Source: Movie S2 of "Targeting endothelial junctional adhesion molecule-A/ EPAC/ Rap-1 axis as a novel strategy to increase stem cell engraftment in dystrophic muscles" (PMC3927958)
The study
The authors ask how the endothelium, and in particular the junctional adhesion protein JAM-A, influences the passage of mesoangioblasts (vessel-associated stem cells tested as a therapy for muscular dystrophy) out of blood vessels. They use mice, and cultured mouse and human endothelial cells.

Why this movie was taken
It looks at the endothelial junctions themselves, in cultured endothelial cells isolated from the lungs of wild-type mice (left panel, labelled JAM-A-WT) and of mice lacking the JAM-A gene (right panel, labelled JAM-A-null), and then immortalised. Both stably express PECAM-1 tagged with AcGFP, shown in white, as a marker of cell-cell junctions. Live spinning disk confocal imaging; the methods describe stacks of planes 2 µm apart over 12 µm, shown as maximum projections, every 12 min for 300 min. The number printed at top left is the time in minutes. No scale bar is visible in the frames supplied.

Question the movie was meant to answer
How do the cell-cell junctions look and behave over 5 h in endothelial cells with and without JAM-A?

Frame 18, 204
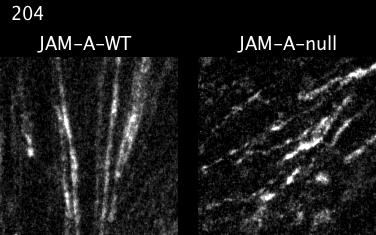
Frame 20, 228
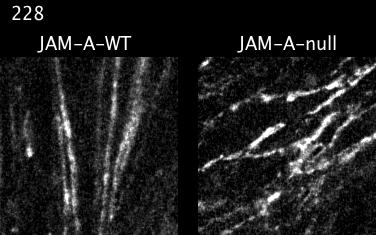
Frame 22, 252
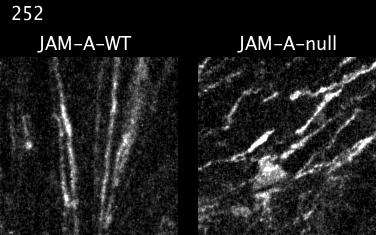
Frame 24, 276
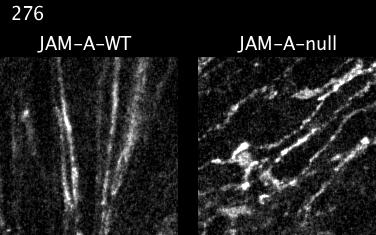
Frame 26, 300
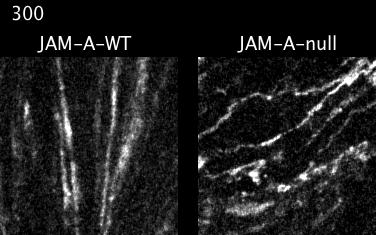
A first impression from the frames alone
Neighbouring null contacts extend or shift the same way along the cells' axis for about an hour. Seen: between 228 and 288 min the inner end of the branch beneath the upper border advances at every interval, ending nearly half a field farther along. The dense bar next to it shifts the same way, and the outer strand also lengthens inward. The upper dense contact does not travel with them, so the whole field is not drifting. Inference: the null cells are not only making random, short-lived contacts. A group of cells may slide together, or contacts may zip up one after another behind an advancing cell. That would be persistent, directed motion hidden by the poor frame-to-frame overlap. The notes describe each contact but not the shared direction.

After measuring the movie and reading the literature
Cell contacts lengthen together behind an advancing patch
In one small field of blood-vessel lining cells lacking JAM-A, one cell border clearly lengthened and two neighbours shifted roughly the same way for about an hour behind a moving bright patch, possibly because one or two elongated cells were crawling, though no cell body was labelled to test this.

No cell body is labelled and only one field per genotype exists, so the cause of this motion is untested. The lane-coherence test did not reach significance in the lanes concerned.

Between 228 and 288 min, 1 of 5 measured contact lanes in the JAM-A-null field clearly moves toward lower left along the cells' axis, 2 of 5 do so irregularly, and 2 do not. The branch beneath the upper border advances about 50 px net, roughly 17 µm if the Fig 5B bar applies to this crop, mostly between 240 and 276 min. Its lane shifts are inward in 5 of 5 intervals, but the bright end itself pauses at start and finish. The bar and thin strand follow with back-and-forth. The upper dense contact retracts outward, and whole-panel shifts are at most about 2 px per frame, so drift is not the cause.

A diffuse fan or loop, which the first reader did not mention, lies ahead of the contact ends; branch and bar meet it clearly in one frame, at 264 min. My preferred inference is that one or two narrow cells crawl and their side borders lengthen behind the front. Two borders of one cell would move together, so shared direction need not mean collective motion. Contact zipping behind a lamella remains open.

In the bar's lane, structures had earlier moved outward for seven intervals, but I picked that run after seeing it. Persistence in fixed bands is marginal: 1 of 6 null bands, joint p=0.047, WT p=0.83. Neighbouring lanes showed no correlation beyond shuffled controls, but a planted signal was only weakly recovered: coordination is unproven, not excluded. Movie S3 showed no comparable run, and Movie S1 bodies were not less stable in null.

The paper describes null junctions as continuously formed and disrupted. Fig 5B's arrowheads show this branch short at 240 and long at 300 min, without direction, speed or shared motion. The nearest work, PMC6119192, shows lamellipodia at the front of elongating endothelial junctions. PMC5738342 shows plaques at poles and linear junctions at sides of elongated cells, and PMC9120158 shows axial, reversing migration. PMC8784505 states that JAM-A-deficient endothelial cells are more motile.

What is left is modest: in one field about 60 µm wide, some junction turnover may be crawling and not adhesion instability.

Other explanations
1. Zipping of new contacts behind a junction-based lamellipodium without body translocation: about 0.20. For: a diffuse sheet precedes linear contacts, as in PMC6119192 and PMC5738342. Against: the bar's bright segment also translates. Cannot be separated from crawling without a membrane label.
2. Coordinated sliding of several independent cells: about 0.10. For: up to 3 of 5 lanes go the same way, and the left bar's inner tip also moves (s about 130 to 112). Against: outer and upper lanes do not join; strands meet one patch; no lateral correlation beyond shuffle, though that test is weakly sensitive.
3. Chance alignment of appearing and vanishing fragments, or mis-linking: about 0.12. For: null adjacent-frame correlation only 0.43-0.66, coherence below threshold, persistence marginal. Against: continuous kymograph streaks over many frames.
4. Stage drift or focus change: about 0.03. Against: small panel shifts, stable sharpness, upper contact receding. Contacts could still enter from another plane in a maximum projection.

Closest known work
Nearest: PMC6119192 (passages read): zebrafish endothelial junctions elongate as cells move along each other, with junction-based lamellipodia at the front of the elongating junction. Same: diffuse patch ahead, linear contact lengthening behind. Differs: in vivo, VE-cadherin/ZO1, no JAM-A loss. Left as new: only an example with PECAM-1 label in cultured JAM-A-null cells, n=1 field.
PMC5738342 (passages read): large JAIL with cadherin plaques at poles of elongated migrating HUVEC, small JAIL and linear junctions at the sides that allow relative movement. Differs in cell and marker.
PMC9120158 (opened): aligned endothelial monolayers migrate along the axis in antiparallel streams, reverse without turning, about 30 µm/h; flat substrates show local aligned domains. Differs: HUVEC nuclei, grooves, streams 100-150 µm, wider than this field.
PMC8784505 (passages read) cites Bazzoni 2005 'Expression of JAM-A prevents spontaneous and random motility' and states that JAM-A-deficient endothelial cells have increased motility with longer protrusions; in MDCK collectives loss lowers directionality. The 2005 paper itself was not opened.
PMC8959349 (review, passages read): mixed roles of JAM-A in endothelial migration; no such contact motion in the passages returned.

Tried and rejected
Whole-panel registration: drift too small. 29-px block matching: sd about 7 px along the axis swamps local motion. Lane velocity coherence: only 5 null lane-windows of those printed passed the shuffled threshold, none in the branch, bar or thin-strand lanes in frames 20-25. Automatic threshold end-tracing: jumped across strands and depended on threshold; only the upper contact was stable. Lateral correlation: no excess over shuffle, and the planted control was only weakly recovered. Band persistence: marginal, 1 of 6 null bands. Movie S1 bodies: null not less stable than WT (lag-6 correlation 0.68 against 0.53), which goes against faster null motion there, though gel, label and the added mesoangioblasts differ.

